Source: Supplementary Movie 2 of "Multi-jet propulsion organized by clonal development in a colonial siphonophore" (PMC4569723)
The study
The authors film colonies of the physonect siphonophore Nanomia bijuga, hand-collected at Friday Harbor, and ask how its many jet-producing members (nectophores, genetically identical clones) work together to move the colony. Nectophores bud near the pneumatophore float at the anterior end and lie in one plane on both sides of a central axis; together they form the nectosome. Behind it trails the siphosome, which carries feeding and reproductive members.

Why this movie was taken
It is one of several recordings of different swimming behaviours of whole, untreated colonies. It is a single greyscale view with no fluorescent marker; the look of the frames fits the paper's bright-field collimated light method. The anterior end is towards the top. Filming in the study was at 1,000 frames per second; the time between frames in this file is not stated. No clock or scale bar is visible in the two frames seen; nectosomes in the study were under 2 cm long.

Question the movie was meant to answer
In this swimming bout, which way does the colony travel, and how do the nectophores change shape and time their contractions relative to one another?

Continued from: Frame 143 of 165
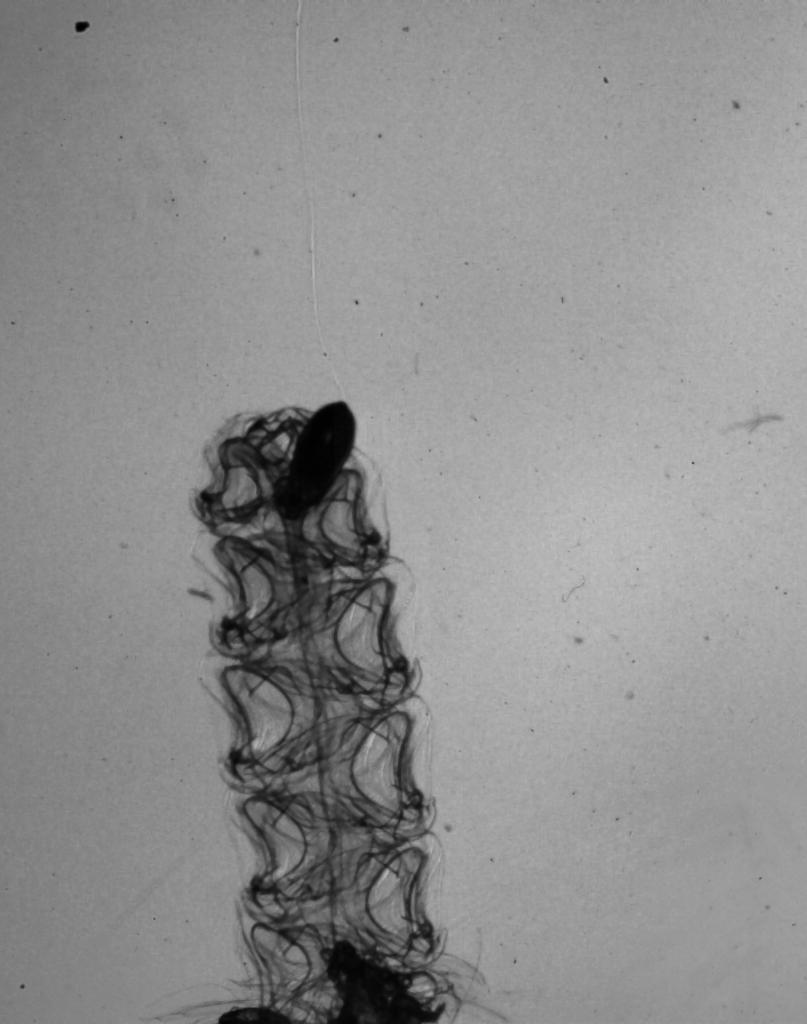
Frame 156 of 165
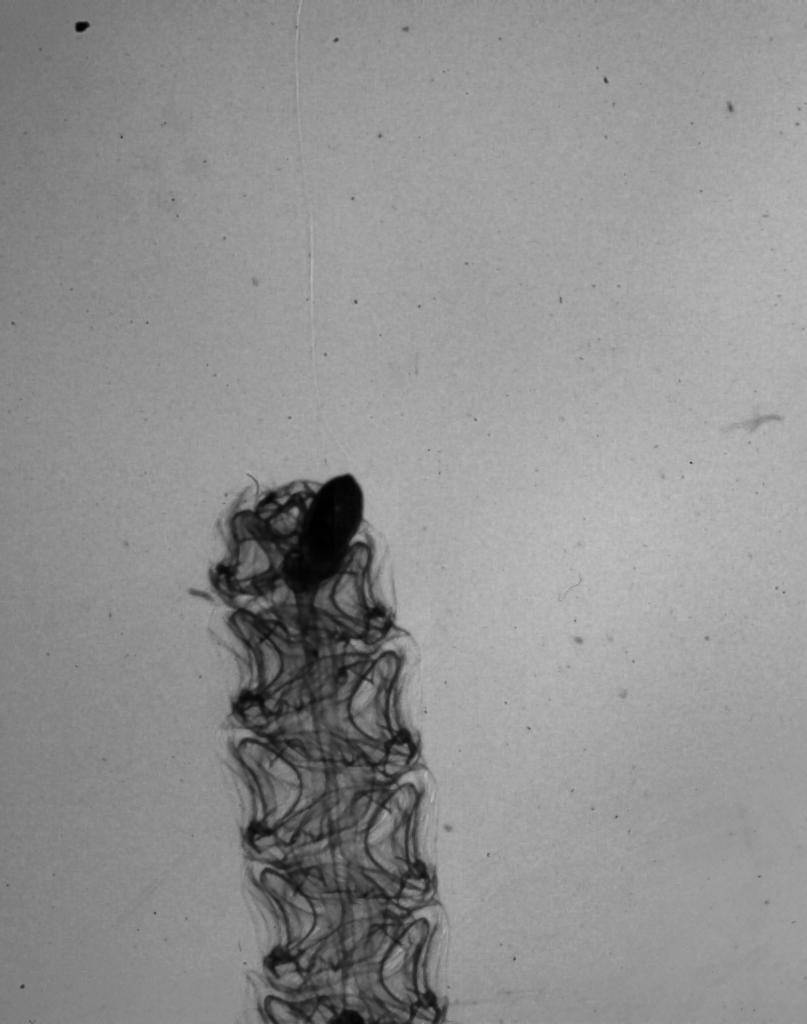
The nectophores are still squeezing water out in one shared contraction and are now far emptier than at its start, but the pulse is beginning to weaken. Opposite openings draw together by roughly another 6 percent, somewhat more slowly per frame than before, and the cavities in both rows narrow into slimmer crescents. The colony backs up by about half a bell length while its speed slips by a few percent, so drag now slightly exceeds thrust.

The velum is the part that changes most. The forward-curled flaps shrink against their openings until they hardly show, and several openings gather into compact, rounded knots. The shrinking bell margins may be bunching the velum, but the loss of speed and slower narrowing make falling jet pressure a likely part of it. No bell refills, so this is the fading end of emptying rather than recovery.

The siphosope's place as a trailing load can no longer be judged: its front cluster moves nearly as far as the nectosome before most of it leaves view.

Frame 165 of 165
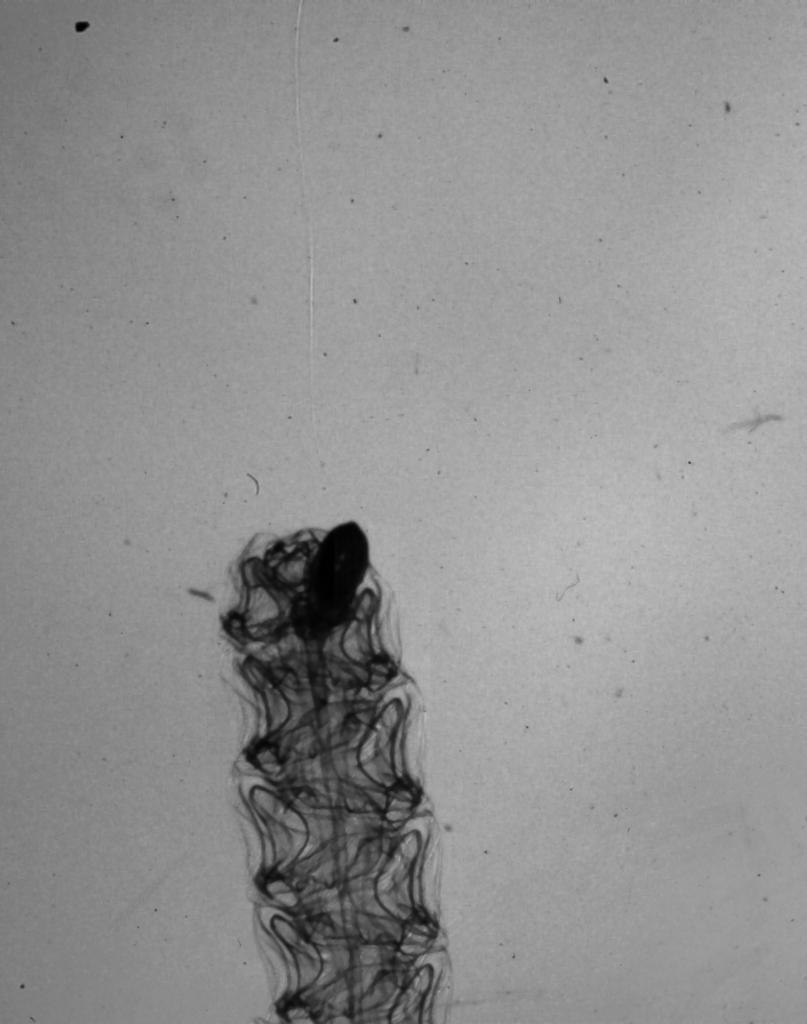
The nectophores end the clip still emptying in the same shared reverse pulse, but the pulse is fading. The colony backs up by about a third of a bell length in nine frames and slows to roughly a tenth below its top speed, while opposite openings draw together by only about another 3 to 4 percent, more slowly per frame than before. The swimming muscle is therefore still shortening, but thrust no longer makes up for drag.

The forward flaps are gone from the openings, and the velum is gathered into knots, several now showing a clear centre. Because the flaps vanish as speed and narrowing both fall, weakening outflow probably contributes, along with bunching at the shrunken bell margins. The jet angle can no longer be read from the flaps, though the particle beside one row still drifts forward, at about the colony's speed.

No bell refills or falls out of step. The movie thus shows nearly synchronous backward swimming, started slightly earlier at the front and probably coordinated by fast conduction along the colony, but not the recovery. The siphosome is out of view, so its load cannot be judged.

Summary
*Nanomia* swims by recruiting many clonal nectophores, each a muscular bell that expels water through a velum. Times are frame numbers, because the frame interval is unknown. At frame 1 the bells were full and the colony was still. From about frame 10 the velar folds loosened in every bell, and between about 17 and 25 flaps, probably velum, everted in order from the front bells to the rear, while the cavities had hardly shrunk. By frame 43 the flaps curled forward and the colony was backing up. Muscle fibres in the velum probably held this shape, turning the jets forward, as shown for reverse swims in other work (PMC13327542, PMC6784285).

One shared contraction then continued to the end. Opposite openings drew together by roughly 37 to 44 percent overall, and rounded cavities (frame 73) became slim crescents (165). The colony retreated about four bell lengths. It gained speed until about frame 120, so thrust exceeded drag; it then held nearly steady, and from about 135 it slowed, losing roughly a tenth of its top speed by 165. The flaps shortened from about 136 and were gone by about 160. The trailing siphosome shortened and its clusters crowded together, mostly as a passive load, until it left view. No bell refilled, so recovery was not recorded.

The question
The colony travels backward, siphosome first. Frames 43 to 165 show this clearly: the float enters view and retreats. The nectophores first evert and curl their velar flaps forward (17 to 43), then slowly narrow their cavities (compare 73, 121 and 165). Both rows contract nearly together: flap eversion starts about five to seven frames later in the rearmost bells than at the front, and after that no bell visibly lags.

The movie answers direction and general synchrony clearly, but the rest only partly. Real durations are unknown. Jet direction is supported by the flaps, the backward travel and two particles: one shot forward and outward from beside a rear opening (44 to 57), and each sped up again as it crossed the line of another bell's jet (63 to 70, 124 to 130). Both lie beside the same row, so the other row's jets are inferred. Relaxation and refilling are missing, so the full cycle cannot be described.

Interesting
1. Velar eversion ran from front to rear in both rows (17 to 25). Reverse escapes are known to be set off near the float (PMC6784285), so this may be excitation spreading backward. I am confident of the order, less of the cause, since bells may also build pressure at different rates. Stem and bell recordings during a reverse swim would separate these.

2. The bells produce one long pulse that fades before it ends: the flaps withdraw while the cavities are still narrowing, and speed then falls (136 to 165). Falling jet pressure or bunching of the velum could explain the flaps. Tracking cavity volume and jet speed together would test this.

3. The siphosome's rear moved forward as the flaps everted and reversal began (20 to 55), which pushing from the front cannot explain, and particles in the water nearby stayed still. Stem muscle is probably recruited with the bells, perhaps to shorten the trailing load. Stem recordings, or reversal after separating the siphosome, would test this.

4. A fine line lengthened from the float's tip during retreat (from about 73 on) and persisted in the water, fading near the float by 165. It could be secreted mucus or water of different refractive index. Confidence in its identity is low. Mucus-binding dye, or filming in well-mixed water, would help.

